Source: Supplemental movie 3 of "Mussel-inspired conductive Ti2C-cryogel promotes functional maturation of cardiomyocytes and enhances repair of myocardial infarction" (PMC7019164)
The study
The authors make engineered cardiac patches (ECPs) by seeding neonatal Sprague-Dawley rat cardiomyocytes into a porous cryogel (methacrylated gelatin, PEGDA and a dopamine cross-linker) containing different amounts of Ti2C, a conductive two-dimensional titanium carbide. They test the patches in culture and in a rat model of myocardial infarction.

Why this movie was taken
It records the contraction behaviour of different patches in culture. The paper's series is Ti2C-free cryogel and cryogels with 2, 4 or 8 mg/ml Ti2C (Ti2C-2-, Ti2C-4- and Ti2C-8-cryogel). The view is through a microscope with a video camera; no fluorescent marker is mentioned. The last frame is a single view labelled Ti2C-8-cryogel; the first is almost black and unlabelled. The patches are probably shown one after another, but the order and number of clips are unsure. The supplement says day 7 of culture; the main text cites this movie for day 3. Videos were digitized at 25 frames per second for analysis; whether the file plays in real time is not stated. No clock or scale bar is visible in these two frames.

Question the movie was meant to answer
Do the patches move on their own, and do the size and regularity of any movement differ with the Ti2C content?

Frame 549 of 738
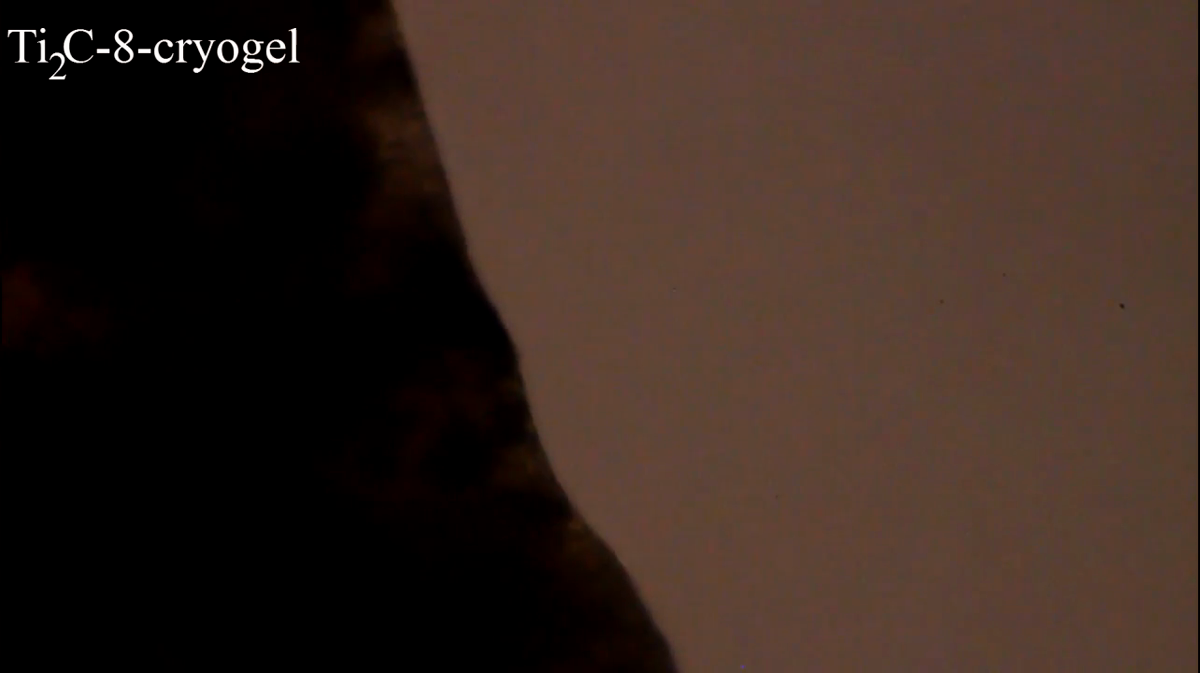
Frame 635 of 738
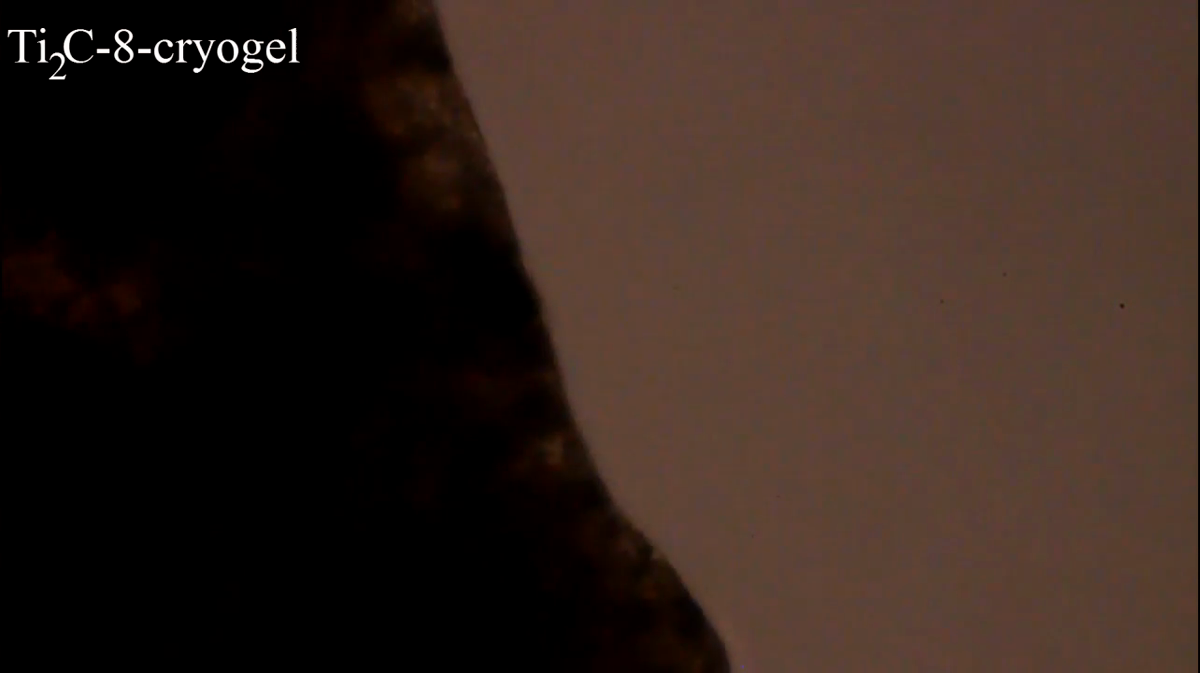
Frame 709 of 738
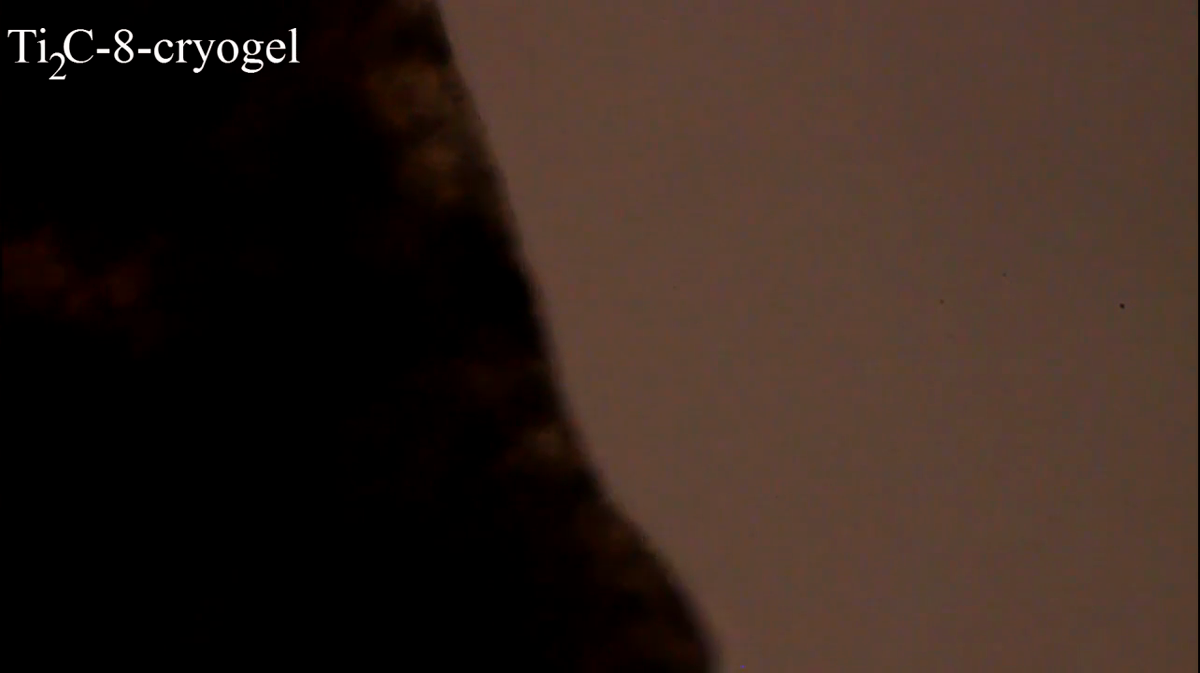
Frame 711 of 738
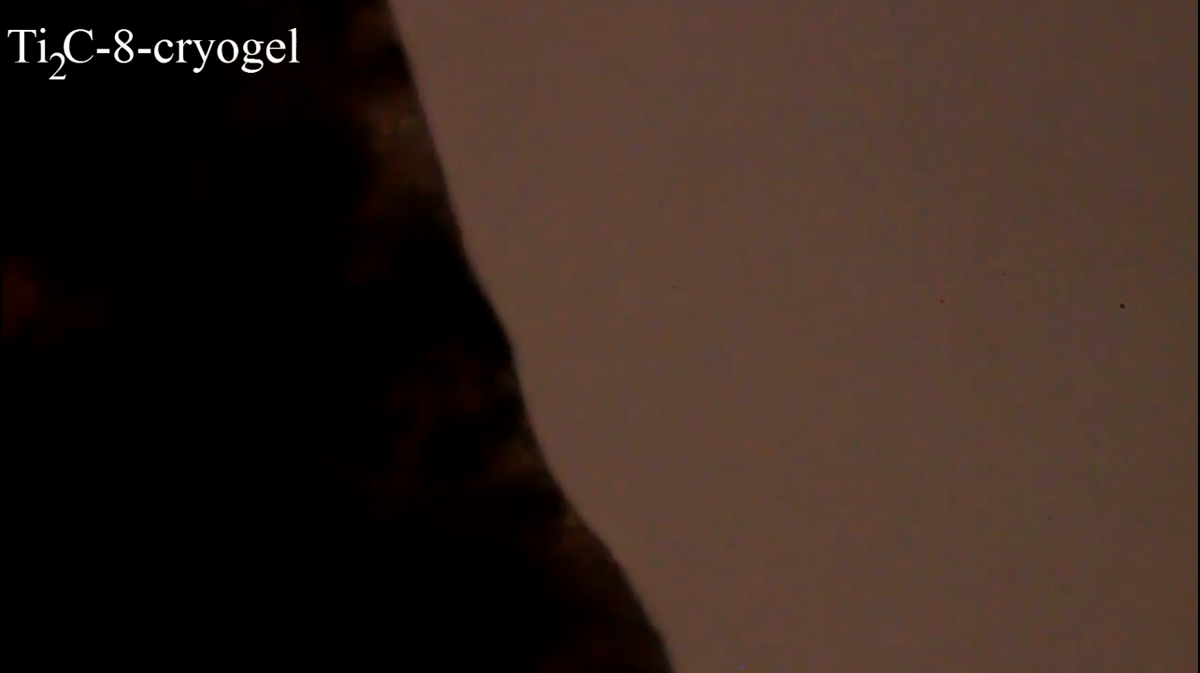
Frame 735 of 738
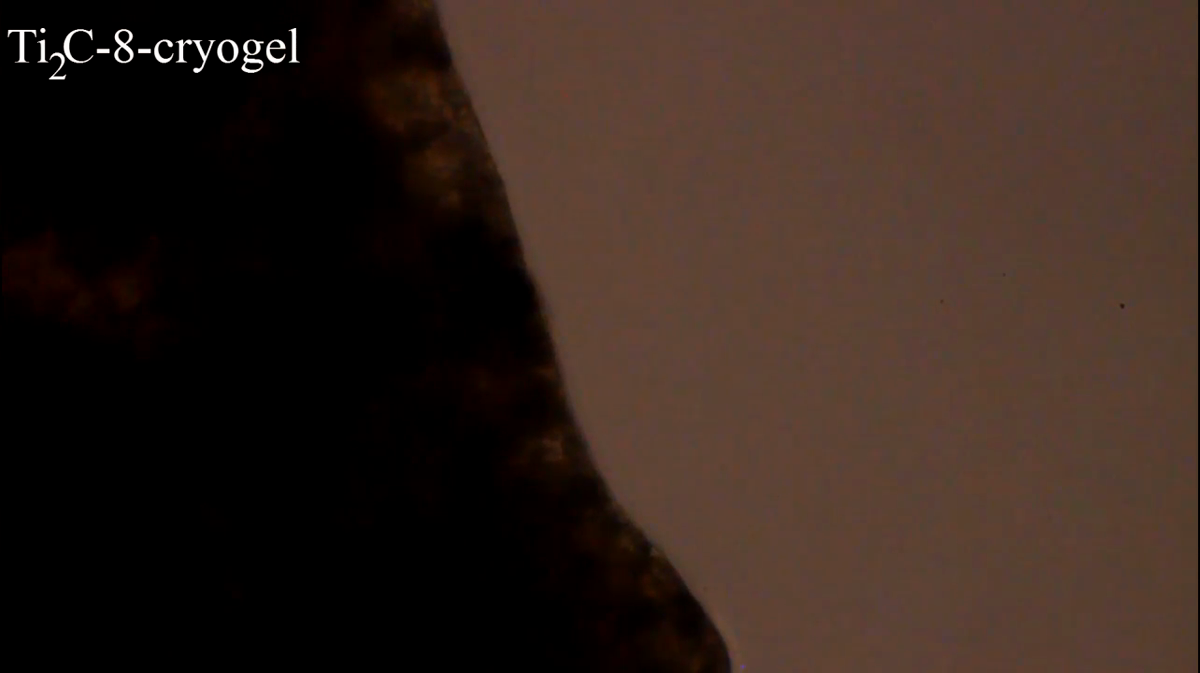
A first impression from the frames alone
The lower margin of the Ti2C-8 patch seems to start contracting, and start relaxing, before the upper margin. Seen: at the start of two separate beats (637 and 709) the lower margin has already moved clearly inward, while the upper margin is still near rest and smeared. At 709 the deep light area also looks close to its resting place. At 715 the lower end has already come part of the way out, while the upper end is still near its deepest point. The same order in onset and release is what a lag along the patch would give. Inference: excitation may enter from below and take a frame or so (about 40-80 ms if playback is real time) to recruit the upper part, which would make conduction visible from mechanics alone. Main alternatives: a rolling-shutter camera, which samples lower rows later and would give the same order, or rotation of the patch as it is dragged. The earlier notes treat the margin as moving together.

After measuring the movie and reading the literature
Bottom-first beating may be a camera row delay
In a beating lab-grown heart patch the lower edge seems to move a fraction of a video frame before the upper edge, but the same order appears in all three patches that could be measured, so a camera that records lower rows later is the likeliest main cause, although unequal delays mean that bending or a small true delay is not excluded.

Does a beat enter the Ti2C-8 patch from below and travel upwards, so that conduction could be seen in movement alone?

First, what could not be done. Turning the camera, using a global shutter, or imaging voltage along the same edge would decide the matter, and none is possible here. One test that could be run came out against a simple camera explanation: a row delay should be the same in every patch and stroke, and it is not.

The observation itself is real. In frames caught during the inward stroke, lower rows have gone further: at frame 637, 33% of full travel at the top and 59% at the bottom. The bottom band is earlier than the top in 8 of 8 complete beats at onset and 8 of 8 at release, by 0.35 ± 0.09 and 0.21 ± 0.03 frame per picture height. The result holds at four edge thresholds. Without the lowest band, however, the onset lag remains and the release lag almost disappears. The early release is therefore seen mainly at the lower bulge.

The interpretation is not supported. Lower rows lead in 3 of 3 patches that move enough to measure, in both strokes. In Ti2C-2, where texture allows rows and columns to be separated, the row term in the main direction of motion is 0.90 ± 0.09 frame per height and the column term 0.41 ± 0.27; an injected lag was recovered exactly. Inside Ti2C-8, the deep light area starts together with the margin at a similar row, so it does not lag at onset as an inward or upward spread might suggest. A camera that reads rows from top to bottom would produce this order. The recorder was a consumer camcorder; its rolling shutter is background knowledge, not a measurement.

Much is left unexplained. The lag runs from about 0.2 to 1.1 frames per height in different patches, and more than one frame cannot be readout. Ti2C-4 is unequal between contraction and relaxation, with large opposite column terms. The deep area relaxes later than the nearby margin. An earlier, coarser Ti2C-2 analysis found no horizontal row trend. The calcium movie shows no matching order. Bending and rotation surely contribute, and blocks follow curved paths. A real delay along Ti2C-8 is possible at about 14%; the onset-only lag is the best argument for it.

The paper reports amplitude, rhythm and 'synchronous' beating, with one curve per sample. Contraction order has been mapped from video before, and need not follow excitation order. This movie should not be read as showing conduction.

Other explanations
(a) Rotation, bending or focus drag as the main cause, about 25%, and very likely a contributor: for, release lag confined to the lowest bulge, curved block paths (at 709 dy -4 to -6 px, then +14 to +22 at 711), and unequal strokes in Ti2C-4. Against, the same sign in 3 of 3 patches with different outlines. (b) Real bottom-to-top spread in Ti2C-8, about 14%: for, onset lag in 8 of 8 beats that survives removal of the lowest band while release lag does not; a wave need not give equal onset and release lags, a camera must. Against, same order in 3 of 3 patches and no onset lag in the deep area. All clips seem to share one camera orientation, so it is not excluded. Three patches alone would share a direction by chance 1 time in 4. (c) Tracking bias from blur, about 1%: the margin is wider at onset frames, but four thresholds agree. (d) Frame blending or splice, <1%: a smeared single edge, no double edge.

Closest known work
Nearest: PMC6895104 (opened) maps order and propagation of contraction in beating cardiomyocyte tissue by image correlation. Same: conduction read from mechanics. Differs: another tissue, 5 fps, and no row-delay control in the passages read. PMC7511828 (opened): contraction and relaxation waves with field potentials in hiPSC sheets; contraction order need not follow excitation order, so a mechanical lag would not prove conduction. PMC13289718 (not opened, abstract): rolling-shutter distortion of moving scenes. Left as new: nothing biological; only that this particular movie carries a row-ordered lag that could be misread as conduction.

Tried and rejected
Ti2C-8 block regression: errors near 0.2 frame and one outlier block at (390,110), replaced by half-crossing times with that block dropped; in those a second upper block at (395,190) is +0.40 at release, unexplained. Ti2C-4 lower-edge tracking jumped between features, replaced by blocks. First Ti2C-2 analysis on 8 overlapping blocks gave no row trend horizontally (-0.03) but 1.26 vertically; the dense grid gives a row trend in both, and is preferred, but the disagreement shows sensitivity to block choice. Logistic onset fit: 0.20-0.26 frame on jackknife. Flicker search in movies 3 and 4: nothing diagnostic. Bumps in movie 4: background barely moved. Ti2C-free: motion under 0.9 px. Calcium movie: lower bands dim (amplitude 0.24-0.46), rising lead without falling lead; this does not match a row delay, but kind of imaging, patch and day differ.

